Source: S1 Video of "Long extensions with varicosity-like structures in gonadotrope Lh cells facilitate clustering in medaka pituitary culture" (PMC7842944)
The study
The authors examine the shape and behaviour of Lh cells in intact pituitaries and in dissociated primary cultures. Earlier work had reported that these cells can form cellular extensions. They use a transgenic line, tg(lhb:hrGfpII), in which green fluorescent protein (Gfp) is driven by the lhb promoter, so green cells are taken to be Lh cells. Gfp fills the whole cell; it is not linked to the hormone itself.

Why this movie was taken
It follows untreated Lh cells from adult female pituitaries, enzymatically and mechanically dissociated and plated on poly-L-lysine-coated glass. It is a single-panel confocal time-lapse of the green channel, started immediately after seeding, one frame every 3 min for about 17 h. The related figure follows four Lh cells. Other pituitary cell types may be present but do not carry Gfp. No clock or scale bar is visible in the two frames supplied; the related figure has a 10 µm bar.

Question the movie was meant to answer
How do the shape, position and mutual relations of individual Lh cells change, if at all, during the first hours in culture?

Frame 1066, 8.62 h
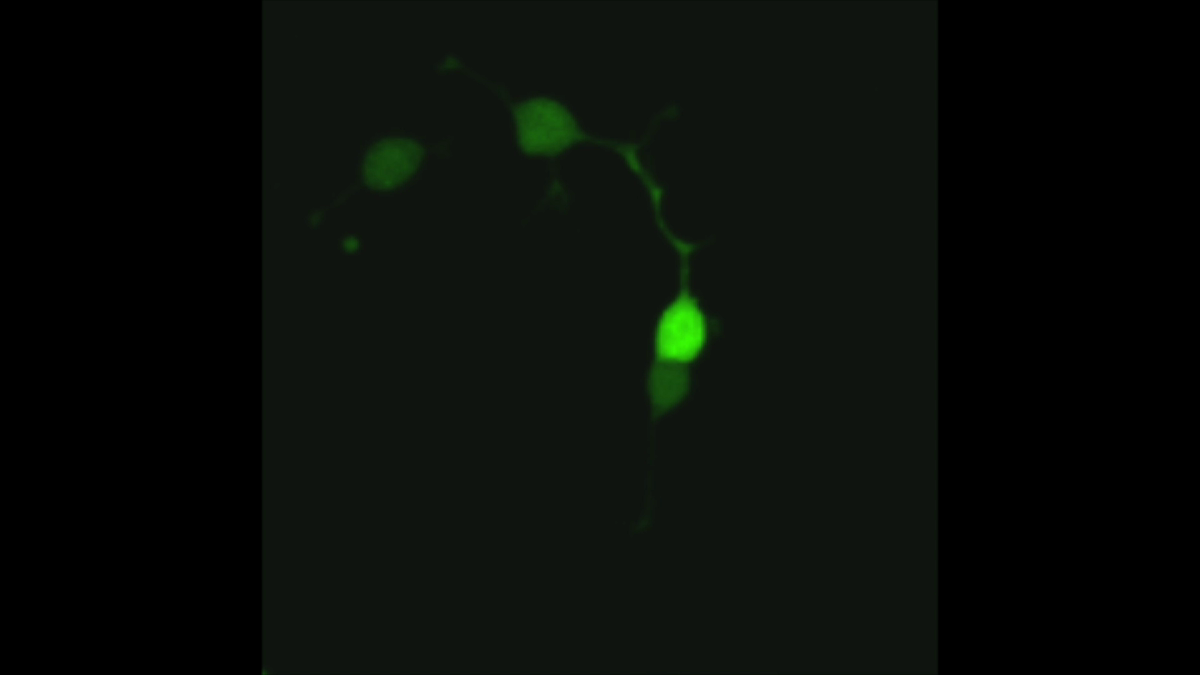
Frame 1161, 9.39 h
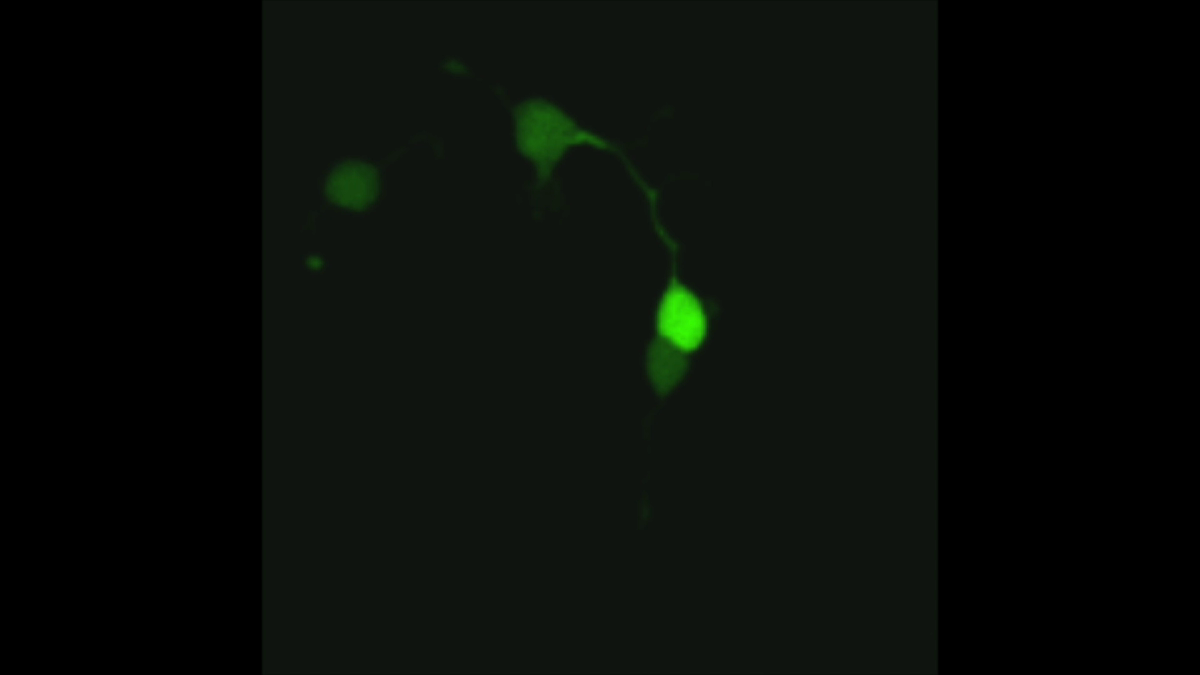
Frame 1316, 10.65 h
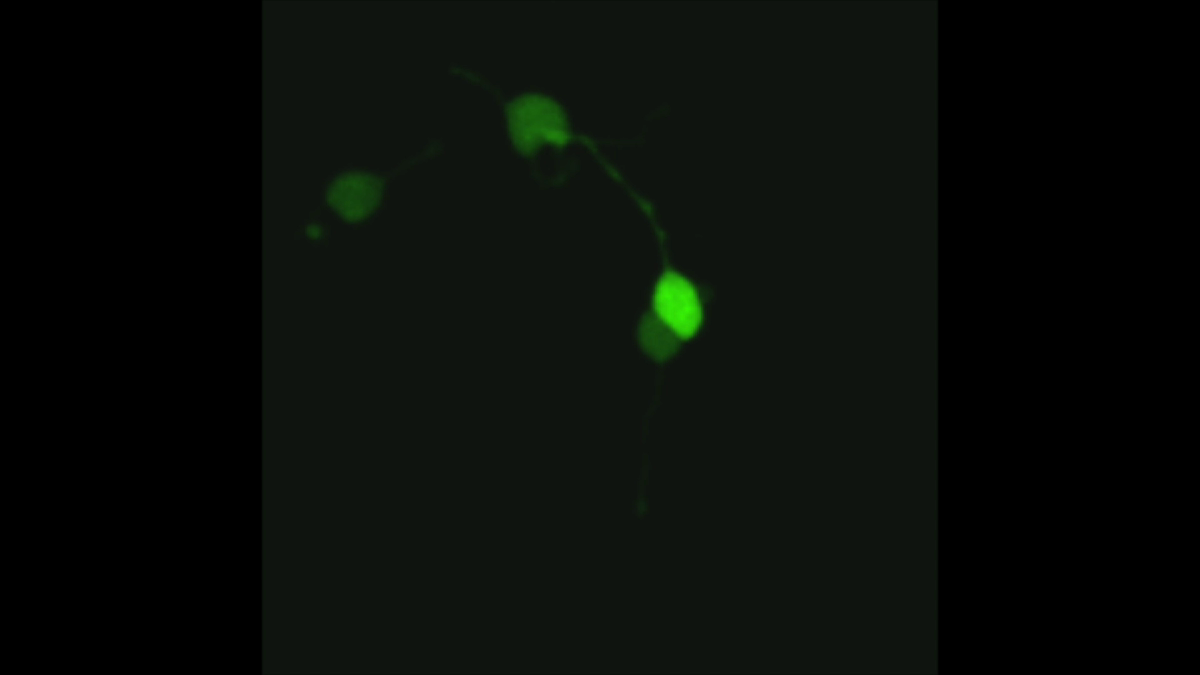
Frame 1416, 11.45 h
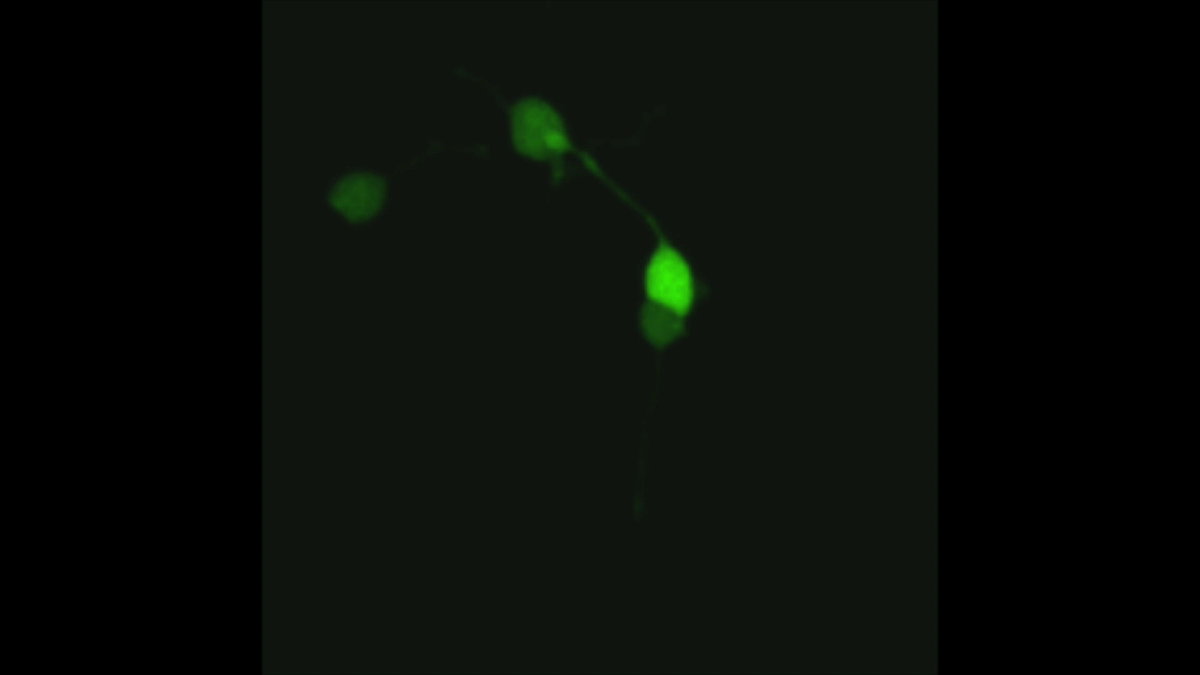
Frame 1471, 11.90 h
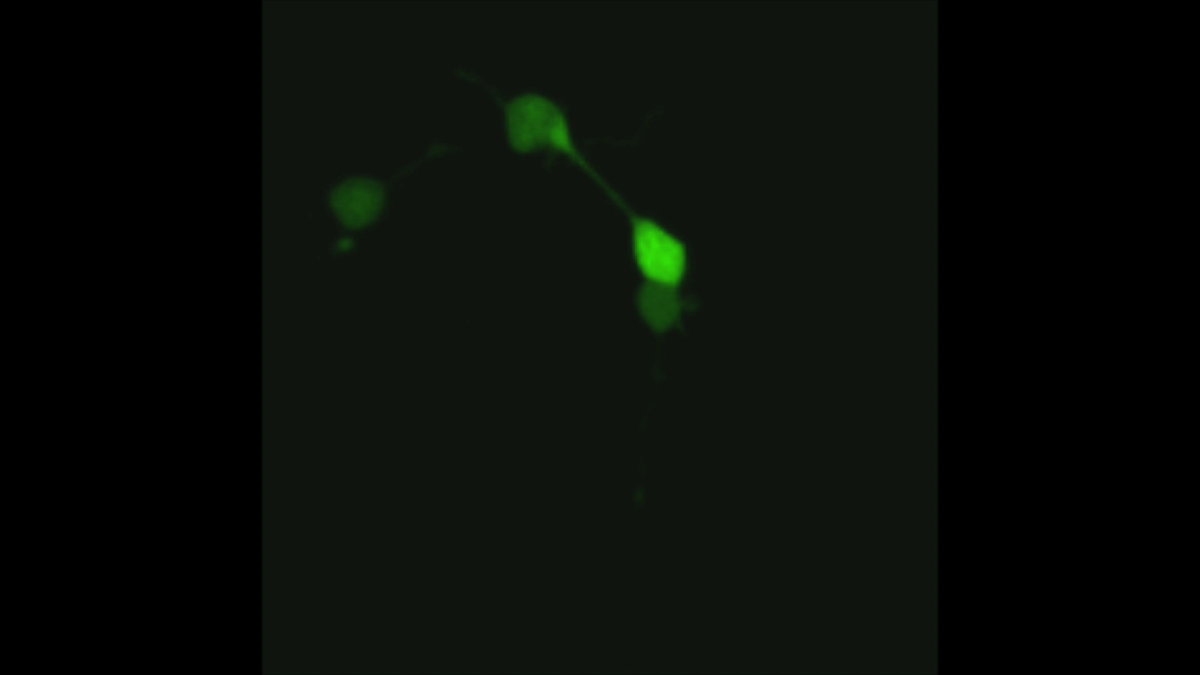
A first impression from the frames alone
An Lh cell loops a process around a small unlabelled cell and draws it in. A branched process becomes a cone, then a thin hook and closed ring (clear at 10.20-10.69 h), which disappears by about 11.2 h. According to the notes, S2 shows a small unlabelled cell inside the ring arriving at the body and staying. Capture by encirclement, delivery, then withdrawal of the loop is unusual for an endocrine cell and not anticipated by the background. Inference: it could be selective recruitment of a partner, a failed attempt at engulfment, or clearance of a dying cell or blood cell. A loop re-forms late, according to the notes.

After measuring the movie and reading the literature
Hormone cell reels in and briefly hugs neighbour
In one recorded event, a fish pituitary hormone cell touched a smaller unlabelled cell with a thin arm, the small cell was then brought in by about 6.6 µm, a loop closed around it for roughly an hour and disappeared, and the small cell stayed attached.

One event in one culture, with no independent repeat, and no test of force, cell identity, viability or 3D shape. Within those limits the observation holds.

In the green-only movie an upper Lh cell sends out a side process that becomes a cone, a hook and a closed ring, then vanishes. S2 is the same recording with transmitted light (correlation 0.96-0.99) and shows a round unlabelled cell, about 6 µm across, inside the ring.

For about 7.6 hours the two cells stayed 13.5 ± 0.25 µm apart and never approached by more than 0.75 µm in any two-hour window. Then a thin process crossed the gap within about 10 minutes, the small cell became pear-shaped towards it, and over two hours the small cell moved 6.6 µm. The Lh centroid moved about 1 µm and three neighbours 1.1 µm or less. Traction by the process is the best inference from this timing; self-propulsion by the unlabelled cell is not excluded.

The order differs from the first reader's title. Rim GFP was absent before contact and patchy and one-sided at first, and it closed over the far side at about 10.0-10.9 h. More than half of the travel came before closure: 75-85% by centre distance, which the cone biases upward, and 57-72% by the small cell's own position. Two facts speak against treating the loop as purely a consequence: a partial hug existed early (frame 182), and the last 2-3 µm coincided with closure. By about 11.5 h the loop was largely gone and the cell stayed attached. A second thin loop, from the bridge, appeared later.

The behaviour is not the rule. Of four contacts with unlabelled cells examined in this field, one shows it. In the others the cell was not moved, was orbited without being pulled, or the Lh cell moved instead. Loose attachment could decide this, but rests on one cell against three. Engulfment and selective recruitment are not shown.

The paper lists orbiting (6) and movement of non-Lh towards Lh cells (2) as separate outcomes, calls shortening after such contact rare, and did not analyse it further. Fig 5B skips the ring. The nearest known case is receptor-expressing RBL-2H3 cells that retract a bead, wrap it with a second pseudopod and release the wrap within minutes.

Verdict: a real single event, a new endocrine example of a known capture routine. Next: 3D imaging with cell-type and death markers, and counts of outcome against target attachment.

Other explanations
(1) Unlabelled cell crawls in by itself: about 12%. Against: no net motion before contact and no protrusion of its own seen. For: 20% of non-Lh cells form extensions by 48 h, and these would be unlabelled.
(2) Attempted engulfment or clearance of a dying cell (meaning, compatible with the mechanics): about 20%. For: close likeness to capture by phagocytic receptors. Against: target stays round and outside, and nearby debris is ignored. Viability untested.
(3) Selective recruitment of a partner: about 15%; untested, and 3 of 4 contacts do not draw the cell in.
(4) Process merely passes by: about 5%. Against: target displacement and rim-following signal.
(5) Optical ring: about 3%. Against: rim dark before contact; signal starts on one side, changes side, vanishes while the cell remains.
(6) Drift or splicing: about 1%.
(7) Ring, cup or sheet: unresolved in a planar projection; diffuse green over the face at some frames (frame 1181).

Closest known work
Nearest: PMC6032007 (opened). RBL-2H3 cells carrying a catfish receptor extend a protrusion, retract a bead to the surface, then a second pseudopod crawls over its outer edge, momentarily wraps it and withdraws, leaving it tethered. Same order. Differs: immune-type line, introduced receptor, inert bead, minutes rather than about 3 h.
PMC7842944 (source, opened): same cells; orbiting and movement towards the Lh cell as separate outcomes.
PMC3791455 (opened): macrophage filopodium holds a bacterium, lamellipodium lifts it, cup engulfs. Differs: filopodium alone does not move the target; target internalised. It cites earlier work on filopodia as pulling tentacles (not opened).
Abstracts only: PMC4815020 (teleost gonadotrope networks), PMC5818004 (protrusions in zebrafish islet cells), PMC10474047 (gonadotrope motility).
Left as new: one example of tether, approach, loop and release by an untreated endocrine cell on a whole neighbouring cell.

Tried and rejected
Optical ring, drift and self-propelled approach tested by rim kymograph, neighbour tracks and pre-contact windows. 'The loop draws the cell in' rejected as the whole account, since more than half of the travel precedes closure; a help from the loop at the end is not excluded.
Measurements against my reading: my first figure of 75-85% of approach before closure is biased by the cone and drops to 57-72% on the small cell's own position; partial hug at frame 182; centre distance rises again to 8.15 µm late; the top-left unlabelled cell also moved 1.31 µm before contact (frames 20-172) and 2.27 µm late (214-350), so unlabelled cells are not wholly static, though its total is far less per hour.
Failed: first batch load, bead control track. S5 cannot show unlabelled targets. Missing and not runnable: 3D, markers, perturbation, other cultures. Searches for pituitary encirclement, lasso filopodia, cell-in-cell and non-professional phagocytes gave no closer endocrine case.

